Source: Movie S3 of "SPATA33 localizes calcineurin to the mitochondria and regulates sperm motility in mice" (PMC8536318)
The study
The authors search for testis-enriched proteins that may bind sperm calcineurin, a calcium-dependent phosphatase, make mice mutant for the candidate genes with CRISPR/Cas9, and examine their sperm and male fertility. One candidate is SPATA33.

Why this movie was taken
It shows live sperm from Spata33 WT/-11 males, which carry one normal copy of the gene and one copy with an 11-bp frameshift deletion (label in the frame: "Spata33 indel HET"). They are the control for a companion movie of sperm with two mutant copies. Sperm from the cauda epididymis were placed in TYH medium and filmed 10 min after incubation with a high-speed camera on an upright microscope. Single panel; sperm appear bright on a dark background; no fluorescent marker is mentioned. Recorded at 200 frames per second (5 ms per recorded frame), played at 20 frames per second (1/10 speed); the file has 160 frames, so about 0.8 s if no frames were dropped. No clock or scale bar is visible in the frames shown.

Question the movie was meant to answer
How do these sperm move, and how does the flagellum, including its midpiece, behave during beating?

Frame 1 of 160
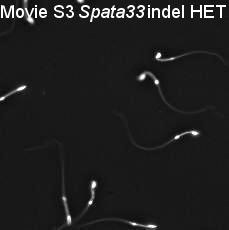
These are mouse sperm, each a head pushed by one long flagellum. Dynein motors slide the microtubule doublets of the axoneme against one another, and because sliding is restrained, it becomes bends that normally travel toward the tail tip. Just behind the head, the midpiece wraps the axoneme in mitochondria and thick outer dense fibres. The longer principal piece carries a fibrous sheath and tapers to a thin end. In earlier work, mice lacking sperm calcineurin made sperm with a stiff midpiece and the males were infertile, so the midpiece is the place to watch. These heterozygotes keep one intact Spata33 copy and set the baseline for the two-mutant-copy sperm.

Ten minutes into TYH, the cells are probably mostly not yet capacitated. Most carry a bright bead roughly a fifth of the way down the flagellum, probably a retained cytoplasmic droplet near the midpiece–principal piece junction, which makes a handy landmark. Between head and bead, one midpiece arches strongly and others curve gently or lie nearly straight, while the principal pieces beyond hold broad bends. This midpiece can therefore adopt a curved shape, but one frame cannot separate active bending from a fixed curve; successive frames must show whether it reverses.

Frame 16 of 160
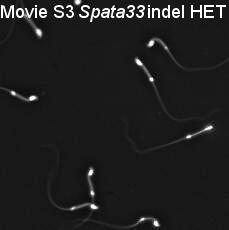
The midpieces of these control sperm bend actively and reverse, which settles the earlier doubt: the curves are phases of a beat. In about 75 ms, the sperm nearest the label swaps the side to which its midpiece curves. The first curve passes beyond the bead and runs down the principal piece as the opposite one builds behind the head, as expected if dynein activity alternates between opposing sets of doublets. A rolling cell could also seem to flip its curve, but rolling alone would not carry a bend tailward.

The strongly arched midpiece beside it straightens within about 10 ms, curves again, then straightens. The cell below, advancing head first, returns to a similar shape after roughly 50 ms, suggesting a beat near 20 Hz. Sliding in the midpiece evidently overcomes the stiffness of its dense fibres and mitochondrial sheath. One intact gene copy in the male is therefore compatible with a flexible midpiece, although calcineurin activity itself is not measured here.

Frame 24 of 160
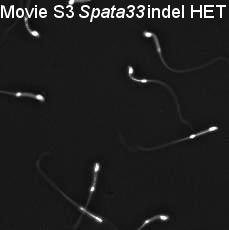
The midpieces repeat the bend-and-reverse cycle in this 40 ms, and each cell keeps its own phase, so the axonemes drive the motion rather than flow in the medium. In the sperm nearest the label, the arch behind the head flattens in about 15 ms and reverses by 20–25 ms. That reverse bend then moves into the principal piece while the original curve starts again at the neck. Its arch was at this same growing stage about 60–65 ms earlier, so this cell beats nearer 16 Hz than 20 Hz.

Its neighbour goes from a straight midpiece to a sharp bend behind the head, while the opposite bend moves down the principal piece. Switching of active dyneins between sides of the axoneme would produce this pairing. The head's changing outline suggests some rolling too, so apparent curvature is not all in-plane bending.

The right-hand sperm bends its midpiece only slightly yet advances, so midpiece amplitude varies among these controls, or its beat plane is tilted.

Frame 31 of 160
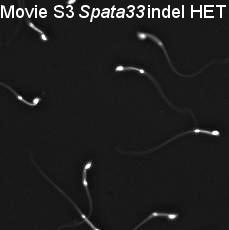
The midpieces swing between opposite bends in an uneven rhythm, holding one curve and then releasing it quickly. The sperm nearest the label tightens its arch behind the head for about 30 ms, then opens it markedly within the next 5 ms. Its neighbour holds a sharp neck bend for about 15 ms, loses it in the next 10 ms and starts to curve the other way. Dynein activity probably switches sides only after the bend has built up, with elastic recoil of the dense fibres and axoneme perhaps helping the release. The 30 ms hold is about half of the 60–65 ms cycle of the sperm nearest the label, which beats more slowly than 20 Hz.

The sperm at the opposite edge completes a reversal in 35 ms, from a shallow curve to a deep hook the other way. The right-hand sperm also gains a shallow midpiece curve, opposite to its principal-piece bend, so its midpiece is flexing too, though weakly.

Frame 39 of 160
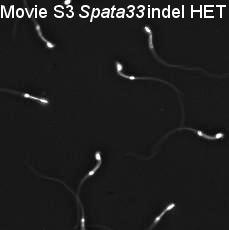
The midpieces in these control sperm again reverse fast and then hold, each cell at its own phase. The neighbour of the sperm nearest the label opens its curve, bends the opposite way within 15 ms, and by 20–25 ms forms a deep hook behind the head that it keeps for about 15 ms. This repeats the swing-and-hold rhythm, as expected if the opposing dyneins take over only once a bend has built up.

The lower central sperm straightens in 15 ms and then bends the other way at its neck, while its former curve sits beyond the bead in the principal piece, so the bend is travelling tailward. The right-hand sperm arches its midpiece, then reverses it within about 10 ms, so the earlier description of weak flexing undersold it.

The sperm at the opposite edge loses its hook in 15 ms and then looks straight for 25 ms. Its flat head narrows toward an edge-on view, so it is probably rolling, turning its beat plane out of view, and the straightness need not mean stiffness.

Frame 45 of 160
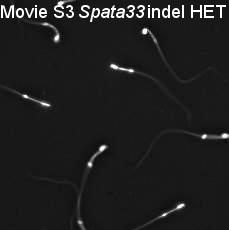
The midpieces keep alternating actively, and the hold and quick release now show in the right-hand sperm too. It keeps a deep arch for about 20 ms, then straightens within 5 ms while the opposite bend in its principal piece moves tailward. Strain stored in the bent axoneme and dense fibres probably helps drive such a release once the dyneins on one side let go.

The sperm at the upper left and the lower central sperm swing more smoothly, passing through straight at 15–20 ms and carrying the opposite bend by 30 ms. Both bend directions are therefore available to these control midpieces.

The central sperm loses its hook in 10 ms, then stays nearly straight as its head narrows. Mouse sperm beat roughly in the plane of the flat head, so it has probably rolled edge-on, hiding the next bend. The left-edge sperm, narrow-headed again, has now looked straight for about 55 ms, longer than one 20 Hz cycle; rolling remains likely, but weak bending is not excluded.

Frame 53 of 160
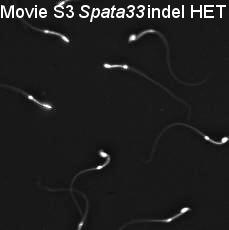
The midpieces of the two sperm that had looked straight now flex. The left-edge cell holds a gentle curve for the last 15 ms or so. The central cell bows slightly one way, straightens, then bows the other way by 35–40 ms. These shallow bends argue against rigid midpieces, and partial rolling probably reduced the visible amplitude, as the central head narrows and broadens again.

In the lower central sperm, the midpiece flips from one arch into a deep hook the other way, while the old bend passes the bead and tightens in the principal piece. The right-hand midpiece also reverses, between about 20 and 35 ms, and a broad opposite bend lies beyond it. Opposing dynein groups taking over at the neck, while earlier bends travel on, would give this pattern.

The upper-left sperm loses its hook, curves oppositely by 15 ms, and is arching back by 40 ms. Its return is not yet as deep, so its period is probably 40 ms or more, still near 20–25 Hz.

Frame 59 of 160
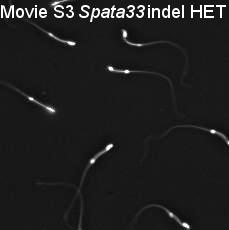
The control midpieces continue their beat, and the newest bends pass cleanly down the flagellum. In the lower-right sperm, an arch forms at the neck within about 10 ms, and by 30 ms it lies beyond the bead in the principal piece while the midpiece begins to curve the other way. Sliding that switches sides near the neck would launch these bends in turn.

The lower central and right-hand midpieces hold their curves for 5–10 ms, straighten within 5–10 ms and then bend the opposite way, repeating the hold and quick release. The central sperm reverses more gently, while a broad opposite bend builds in its principal piece.

The upper-left sperm deepens its arch for 10–15 ms and carries the opposite curve by 30 ms, about 55 ms after it last did so. Its beat is therefore nearer 18 Hz, slower than the earlier 20–25 Hz estimate. The left-edge midpiece straightens again with its head still narrow, so rolling and weak bending both remain possible.

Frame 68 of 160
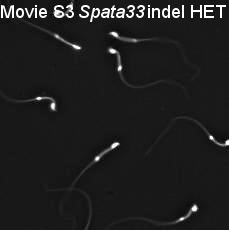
The left-edge midpiece now bends strongly, removing the doubt about weak flexing. Straight and narrow-headed at first, it curves one way within 10–15 ms as its head broadens, passes through an S-shape, and forms a deep hook the other way by 40 ms. Its earlier straightness therefore came at least partly from a tilted beat plane, not a rigid midpiece. This hook points to the opposite side from its deep hooks in the first 160 ms, so the cell has probably rolled over and now shows its other face.

The upper of the two central sperm keeps its neck hook for about 35–40 ms of this interval, nearly 50 ms in all, or close to a whole 20 Hz cycle. Its head then blurs and the hook opens within 5 ms, so rolling probably adds to the apparent speed of this release. In the cell below, the head also blurs, the midpiece swings steeply, and a sharp neck bend appears while the opposite bend occupies the principal piece, as expected if alternating dynein activity keeps launching bends tailward.

The upper-left midpiece reverses, deepens its arch, then returns to a shallow version of its starting curve in about 45 ms. Roughly 20 Hz thus remains reasonable for this cell, while the upper central one is slower.

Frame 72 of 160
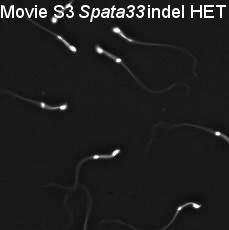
The control midpieces bend along their length, not only at the head–neck joint, as expected if local sliding deforms the whole mitochondria-wrapped segment. In the lower of the paired upper central sperm, the sharp neck bend spreads into a smooth midpiece arch within 10 ms. The midpiece is straight by 20 ms, with a shallow curve of the same sense just beyond the bead, so the bend has probably flattened while moving tailward.

The left-edge sperm holds its hook for about 5 ms, opens most of it in the next 5 ms and is shallowly curved the other way by 20 ms. The lower-right midpiece reverses within 15–20 ms. Both half-beats fit roughly 20 Hz or slightly faster. In the lower central sperm, a neck bend grows as the opposite bend tightens beyond the bead, consistent with opposing dynein groups working at different levels.

The upper-left midpiece stays nearly straight, but 20 ms is too short to call it stiff.

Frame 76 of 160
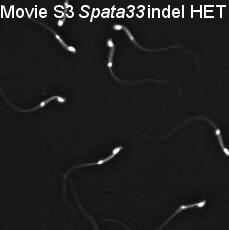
The control midpieces launch a new bend at the neck while the previous one leaves past the bead, the clearest sign yet of tailward travel. The left-edge midpiece deepens its curve for 5 ms, becomes S-shaped by 10 ms, and arches the opposite way at the neck by 20 ms, while its old bend occupies the principal piece. The new hook is still deepening, and it was at this same stage about 50 ms earlier, so its beat is near 20 Hz. Both paired upper central sperm make the same handover, though the lower cell's head and midpiece blur, so it probably moves partly out of plane.

The lower-right midpiece holds its arch for 15 ms, then straightens within 5 ms. The lower central one flattens just as abruptly, consistent with dynein switching aided by elastic recoil.

The upper-left sperm, nearly straight before, gains a shallow neck curve, which argues against a rigid midpiece.

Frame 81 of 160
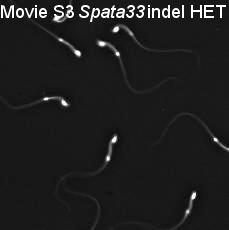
The two lower sperm each send a complete bend out of the midpiece, showing how quickly a control midpiece passes its curve on. In the lower central cell, the midpiece is straight for 5–10 ms, arches as the head swings round, and by 25 ms is nearly straight again with that bend just beyond the bead. The lower-right cell does the same slightly earlier. If the bead marks the end of a typical mouse midpiece, about 22 µm long, the bend travels at very roughly 2 mm/s. The lower central head rounds briefly, so some rolling may contribute.

In the lower of the paired upper central sperm, a sharp neck hook forms by 10–15 ms and then spreads into a midpiece arch, as local sliding recruits more of the segment. Its partner and the left-edge cell mostly hold their neck bends, the left-edge hook opening only at the end. The upper-left midpiece reverses shallowly, again arguing against stiffness.

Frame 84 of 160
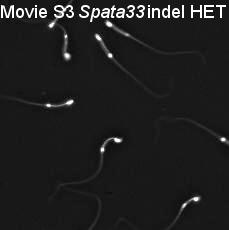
The control midpieces hand over between opposing bends within 15 ms, some releasing a held curve while others load the next. The left-edge sperm drops its neck hook in 5 ms, then curves shallowly the other way over the next 10 ms. The lower of the paired upper central sperm also straightens in 5 ms, and its partner follows about 5 ms later. In the lower cell, the straight segment now extends into the principal piece as the older bend moves tailward, as expected when sliding reverses near the neck and earlier bends keep travelling.

The lower central midpiece, straight at first, builds a deep arch over 10–15 ms, opposite to the bend it has just sent past the bead. The lower-right cell does the same more shallowly. So bend build-up too can be fast, suggesting active dynein drive and not just recoil.

The upper-left midpiece swings through a large angle with little curvature, because the main bend now lies beyond its bead. Its rounded head suggests it is tilting as well.

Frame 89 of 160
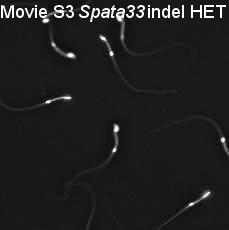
The control midpieces go on launching bends near the neck and passing them tailward. The upper of the paired upper central sperm shows the whole sequence: its straight midpiece curves within 5 ms, the bend sharpens near the bead by 15 ms, and by 25 ms it lies in the principal piece with the midpiece nearly straight again. In the left-edge sperm, the midpiece reverses while its former curve deepens beyond the bead.

The upper-left midpiece now hooks at the neck by 10 ms, spreads this into a deep arch, and begins to open by 25 ms as the bend reaches the bead. Its recent shallow curves therefore reflected beat phase or tilt, not limited flexibility.

The lower central midpiece loses its deep arch within about 10 ms and is bowed the opposite way by 15–25 ms. No equally deep bend appears just beyond its bead, so some curvature probably relaxes elastically, or turns out of plane, instead of travelling on intact.

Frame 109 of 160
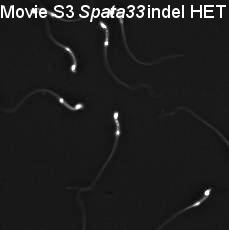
The control sperm keep a regular beat that drives them forward. In the lower central sperm, the midpiece goes through a shallow bow, a sharp opposite neck hook and a nearly straight phase, then repeats each about 45 ms later, a beat near 22 Hz with both hooks to the same side. Over these two cycles the head and bead advance by 0.75–1 midpiece length, roughly 0.2 mm/s if the midpiece is 22 µm. The right-hand sperm leaves view except for its tail.

The lower-right midpiece now bends least: it stays nearly straight, mostly with a narrow head, and shows only two brief shallow hooks to one side, about 60 ms apart. It also gains less than half the ground of its neighbours. Rolling edge-on would hide its bends, but a weaker beat is not excluded.

The left-edge midpiece hooks, reverses, lingers nearly straight with a narrow head, and hooks again about 70 ms after the first as its head broadens. It then bends deeply the other way. The upper-left sperm returns to its arch in about 50 ms, then curves deeply the other way. The lower of the paired upper central midpieces mostly alternates between straight and one-sided bends, through biased dynein activity or a tilted beat plane.

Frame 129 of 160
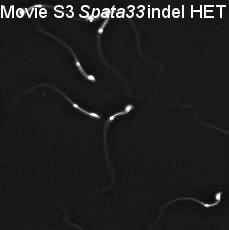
The control sperm keep turning their midpiece beat into forward progress. The upper-left sperm moves from a deep arch to the opposite curve within 15 ms, and shows the same arch again after 50 ms, supporting roughly 20 Hz. Over two cycles it gains about one midpiece length, near 0.24 mm/s if the midpiece is 22 µm.

The lower central midpiece stays nearly straight for about 50 ms while its head narrows, then hooks at the neck as the head broadens. This hook points to the side opposite to its hooks at 415–505 ms. The cell has therefore probably rolled over, passing edge-on, so that the deeper side of an unequal beat now faces the other way; stiffness would not explain the change of side. Within another 35 ms the opposite bend sits at the bead. The left-edge sperm alternates clear bends for about 45 ms, then shallower ones as its head narrows.

The lower-right midpiece straightens, then hooks to the same side twice about 45–55 ms apart, each time straightening or bending slightly back between. Biased dynein activity is possible, but the opposite bend in its principal piece suggests both sides work.

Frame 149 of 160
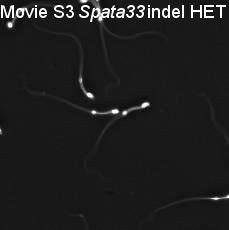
The midpieces of the control sperm keep reversing at near 20 Hz, and the cells advance as they beat. The upper-left sperm curves one way, straightens and bends slightly back within 35 ms, then forms a deep hook within the next 15 ms. It returns to a shallower curve of that sense 50 ms later. Over two cycles it gains nearly one midpiece length, again about 0.2 mm/s on the assumed 22 µm.

The left-edge midpiece now arches clearly both ways, and its head varies from narrow to round. This strengthens rolling as the reason for its earlier shallow bends.

The lower central midpiece is less symmetric: it hooks to one side, straightens or bows only faintly back, then hooks that way again 50–70 ms later. Opposing dyneins still seem to act, because opposite bends occupy its principal piece; unequal sliding or tilt could explain the difference. It comes close to the left-edge sperm without obvious synchrony. The lower-right sperm is leaving view, so its straighter midpiece says little.

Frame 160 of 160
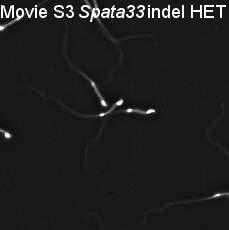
The control midpieces are still bending both ways when the recording ends. The left-edge sperm's midpiece goes from a shallow curve through straight to the opposite arch within 30–35 ms, then curves the original way again by 55 ms, matching a beat near 20 Hz. The upper-left midpiece straightens within 10–15 ms, bends slightly back the same way, then arches deeply in the opposite direction by 40–45 ms and straightens 10 ms later, while a bend of the starting sense lies beyond the bead. Alternating dynein activity would launch opposing bends in this way.

The lower central midpiece again hooks to its present favoured side, then opens and ends with only a shallow opposite bow, so its beat is two-sided but unequal in view. The cells now meet or overlap without stopping.

Across this 0.8 s movie, these heterozygous sperm have midpieces that bend and release within single beats, and they advance. One intact *Spata33* copy in the male therefore supports midpiece bending; what SPATA33 itself does depends on comparison with the two-mutant-copy sperm, since calcineurin is not measured here.

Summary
Each sperm beats by alternating dynein-driven sliding between opposing microtubule doublets. This bends the midpiece one way and then the other, and launches waves along the principal piece. In these heterozygous controls, the sperm nearest the label reversed its midpiece curve within the first 75 ms. Bends passed from mid-midpiece to just beyond the bead, the presumed midpiece end, in about 10–15 ms, most completely around 375–440 ms. Several midpieces held a curve for 10–30 ms, and one for nearly 50 ms, then released it within 5–10 ms, which suggests that dynein switching is helped by elastic recoil. Most cycles lasted 45–60 ms, near 20 Hz; the sperm nearest the label was slower, at 60–70 ms or more.

Apparently straight phases often coincided with a narrow head. The left-edge sperm, for example, looked straight at 190 ms but hooked deeply by 335 ms, toward the side opposite to its earlier hooks, so it had probably rolled over. The cells advanced head first: the left-edge and lower central sperm each covered between five and six midpiece lengths in 0.8 s, roughly 0.15 mm/s if a midpiece is 22 µm. The lower-right sperm slowed while its midpiece looked nearly straight, around 440–560 ms.

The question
These sperm swim forward with active, roughly 20 Hz beats, and their midpieces bend along their length, straighten or reverse within each beat, and pass bends tailward. For the control, the movie answers this clearly. Frames 1–16 show reversal, frames 59–68 show the left-edge midpiece recovering strong bends, frames 76–89 show tailward travel, and frames 89–109 show repeated cycles with advance. A change of side between groups of beats is weaker evidence, because rolling alone can produce it. In the companion movie of two-mutant-copy sperm, two midpieces followed through the movie kept a curve to one side for about 200 ms or more while the principal piece beat. They changed side only slowly, and within any 60 ms their curve varied roughly two-fifths as much as here. Bend angles and exact frequencies are only partly answered, because rolling changes the visible curvature and there is no scale bar or clock. Neither SPATA33 nor calcineurin is measured, so how SPATA33 acts remains open.

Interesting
1. All the sperm followed long enough flex their midpieces, although about half the sperm from such males should carry the deletion allele. Spermatids may share Spata33 mRNA or protein through cytoplasmic bridges. Confidence is low to moderate, as few cells are seen and none is genotyped. Test by single-sperm genotyping after filming, or by SPATA33 staining.

2. Midpieces hold a bend and then release it quickly. Dynein switching may wait for a strain threshold, with recoil aiding release. I am fairly sure of the uneven timing, less of the cause, since rolling can mimic it. Test with three-dimensional tracking and demembranated sperm at graded ATP.

3. In several cells the midpiece bends more deeply to one side for a few beats, then to the other. The lower central sperm hooks one way at 35–95 ms, the other at 200–365 ms, the first way at 415–505 ms, and the other again from about 605 ms; the left-edge sperm switches similarly, with a narrow head between its first groups. This fits an unequal beat in a cell that rolls over, which in other mouse sperm lets an asymmetric beat give a straight average path (PMC4354980). Confidence is moderate, because the hooked head tip is barely resolved. Test at higher magnification, noting which face of the head is up, with calcium imaging to ask what sets the asymmetry.

